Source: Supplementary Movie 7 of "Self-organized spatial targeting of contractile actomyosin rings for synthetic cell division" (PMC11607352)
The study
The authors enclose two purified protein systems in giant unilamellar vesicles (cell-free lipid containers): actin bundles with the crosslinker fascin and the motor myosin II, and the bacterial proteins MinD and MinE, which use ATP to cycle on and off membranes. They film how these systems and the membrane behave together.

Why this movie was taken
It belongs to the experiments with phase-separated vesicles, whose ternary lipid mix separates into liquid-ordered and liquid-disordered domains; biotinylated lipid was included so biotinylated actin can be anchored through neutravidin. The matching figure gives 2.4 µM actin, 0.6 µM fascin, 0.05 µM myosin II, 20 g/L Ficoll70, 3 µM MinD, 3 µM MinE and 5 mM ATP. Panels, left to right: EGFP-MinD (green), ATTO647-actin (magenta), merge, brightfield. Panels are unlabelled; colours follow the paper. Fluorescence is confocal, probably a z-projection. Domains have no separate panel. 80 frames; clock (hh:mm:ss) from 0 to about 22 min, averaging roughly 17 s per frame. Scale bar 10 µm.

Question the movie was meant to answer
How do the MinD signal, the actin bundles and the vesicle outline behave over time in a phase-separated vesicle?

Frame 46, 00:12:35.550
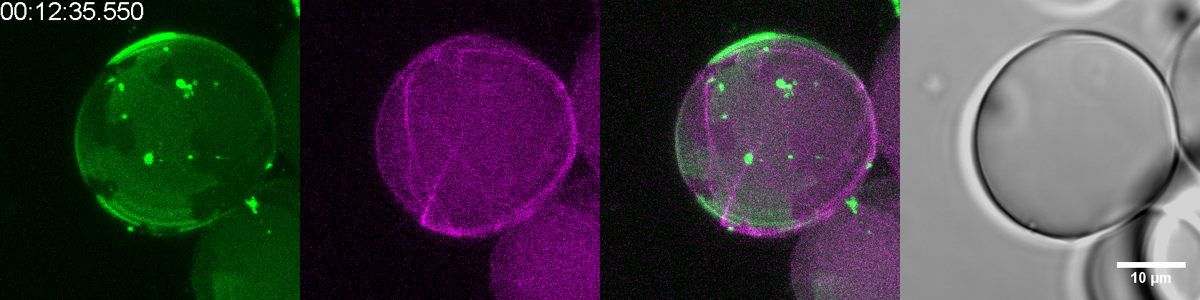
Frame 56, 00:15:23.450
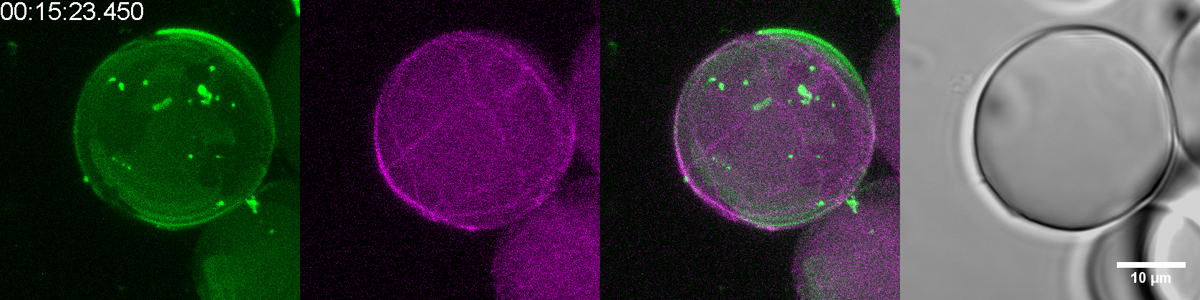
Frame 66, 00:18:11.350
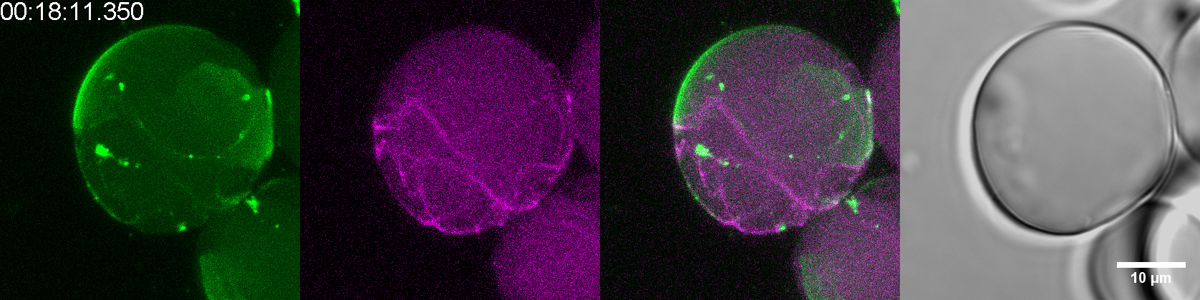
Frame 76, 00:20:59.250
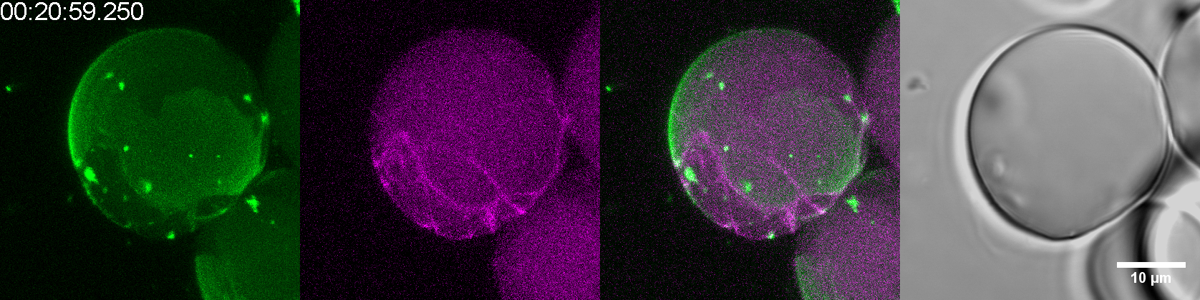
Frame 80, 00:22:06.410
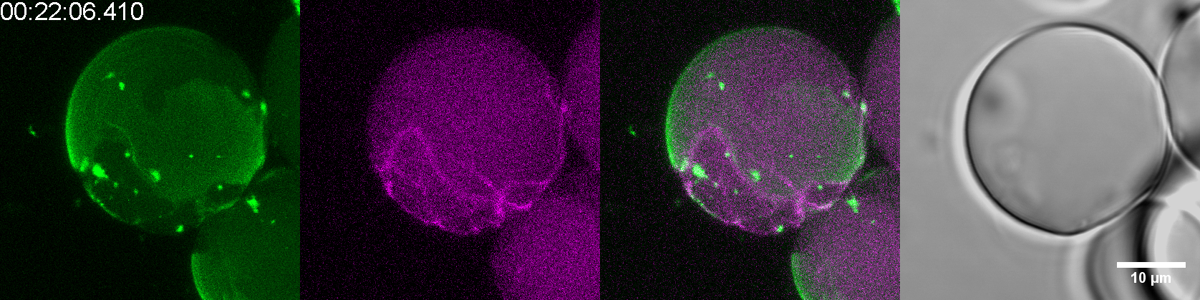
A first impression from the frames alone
The third dome rounds abruptly while still MinD-dense, as its framing actin bundle kinks. The dome stands nearly 3 µm proud at 16:30. The outline rounds between 16:47 and 17:04, before MinD leaves the apex (gap at 17:37, most signal gone by 18:11). The framing bundle is smooth at 16:47 and sharply bent by 17:37, and MinD-coated membrane has spread past its rim end. The first two bulges collapsed with MinD loss, so this event separates the shape from MinD occupancy. Inference: the dome needs an actin frame that holds its base narrow. When the frame slips, buckles or is pulled by myosin, stored membrane area relaxes into a sphere, so actin would act as a mechanical gate on Min-driven bulging.

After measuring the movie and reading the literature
A protein-coated bulge flattens as its base widens
In one artificial vesicle, a bulge coated with the bacterial protein MinD went round within one 17-second frame while still mostly brightly coated, in the same frame that its coated base widened and the actin bundle at its edge began to bend, but this link was not seen in two other sudden flattenings of the same vesicle.

What cannot be tested comes first: cause. There is no bundle cutting, no vesicle without myosin or anchors, and no 3D membrane signal. A test of the base-width idea that could be run came out against it as a general rule.

The event itself is real. Between frames 61 and 62 (16:47 to 17:04) the outline's departure from a circle falls from 0.34 to 0.19 µm, and the dome's radius rises from 12.7 to 14.7 µm by MinD rim or 13.4 to 15.5 by silhouette, the latter matching the body. Brightfield agrees. Most of the dome is still MinD-coated: its mean drops 8 % and its rim sum rises. A small dim spot is, however, already present at the rim in frames 62-63, and the projection is not linear in protein amount.

In the same interval the coated base widens from 119 to 158 degrees, to a chord of 31.2 µm against a diameter of 31.8. This holds at three of four intensity thresholds. The bordering bundle starts to bend, 18 to 39 degrees, and reaches 81 after the outline is round. The first reader timed the bend too late. Order within 17 s is unresolved.

A wide base leaves a cap little room to protrude, so geometry explains this event well. It does not explain the vesicle's other behaviour. Over 24 MinD-dense frames the shape follows neither base width (rho -0.07) nor MinD (0.14). From frame 56 to 61 the bulge grew while its base widened. Of three sudden roundings, only this one came with a base jump. The reader's contrast with earlier bulges is also weaker than stated: the second flattened while MinD-dense at frames 18-24, and dense MinD gave little bulge at frames 11-16.

One of two other blebbing movies measured, Movie 5, shows flattening with MinD bright, 6.5 to 8.6 µm, and radius rises with chord. There radius also falls with MinD, and at frames 14-16 it drops with an unchanged chord.

The paper already says that actin-delimited areas bulge, that MinDE moves bundles, that areas change and that bundles bend. Its figure of this vesicle stops at 7 min; vesicles without MinDE stay round. The nearest outside work relates cell bleb formation to the width of the cortex-free region. What is left as new is a single timed event, an unreported detail of a described behaviour. Actin as a mechanical gate remains possible at about 15 %; membrane relaxation dragging the frame fits the timing equally well.

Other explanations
1) Actin gate (slip, buckling or myosin pull releases the dome): the bend starts in the same interval (18 to 39 deg), but most bending follows rounding, 2 of 3 sudden roundings had almost no base change, and no perturbation exists. ~15 %.
2) Reverse cause or common cause: the membrane relaxes (tension, adhesion, fluid redistribution) and the frame and MinD spread with it. Fits same-frame timing and the roundings without base change; tension and volume are unmeasured. ~20 %.
3) Dome turned out of profile: tilting a cap smaller than a hemisphere should shrink its rim arc, but it grows about a steady mid-angle of 75-77 deg. Partial tilt remains possible, as bundles and aggregates shift together at f58-64. ~10 %.
4) MinD redistribution drove it: the mean drops 8 % and a dim spot appears at f62, so thinning by spreading is possible; bulk MinD loss is not, as the rim sum rises. ~15 %.
5) Contact with the neighbour: excluded from outline fits; the free shoulder at 120-135 deg is away from it. ~5 %.
Rivals overlap with the best explanation and need not sum to 100 %.

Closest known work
Nearest: PMC11607352 (source, opened): same actin-delimited blebs, changing patch area, bundle bending. Left as new: one timed case in which a dome rounds while mostly MinD-coated as its base widens and the bundle starts to bend.
PMC7986748 (Fu 2021, opened, passages): MinDE deforms membranes reversibly, tube length follows MinD; no actin frame. PMC5709380 (cell blebs, opened, passages): bleb formation depends on width of the cortex-free region and pressure; cells, not Min. PMC8050101 (Litschel 2021, opened, passages): actomyosin rings slip on fluid vesicle membrane; no Min, no dome. PMC6158289 and PMC10784401: search abstracts only.

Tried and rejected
Base width as a general rule: tested over 24 MinD-dense frames and 3 sudden roundings, not supported. Bulk MinD loss as trigger and simple rotation: disfavoured. Movie 5 silhouette tracking failed (debris, neighbours), replaced by dome-circle fits that first recover the main event. Fixed-centre outline at f1-9 was off-range, replaced; body-fit heights from f63 in a check are unusable. Minimum curvature at the shoulder was noisy. Tests that cannot be run here: bundle cutting, no-myosin, no-neutravidin, 3D area and volume, membrane tension.

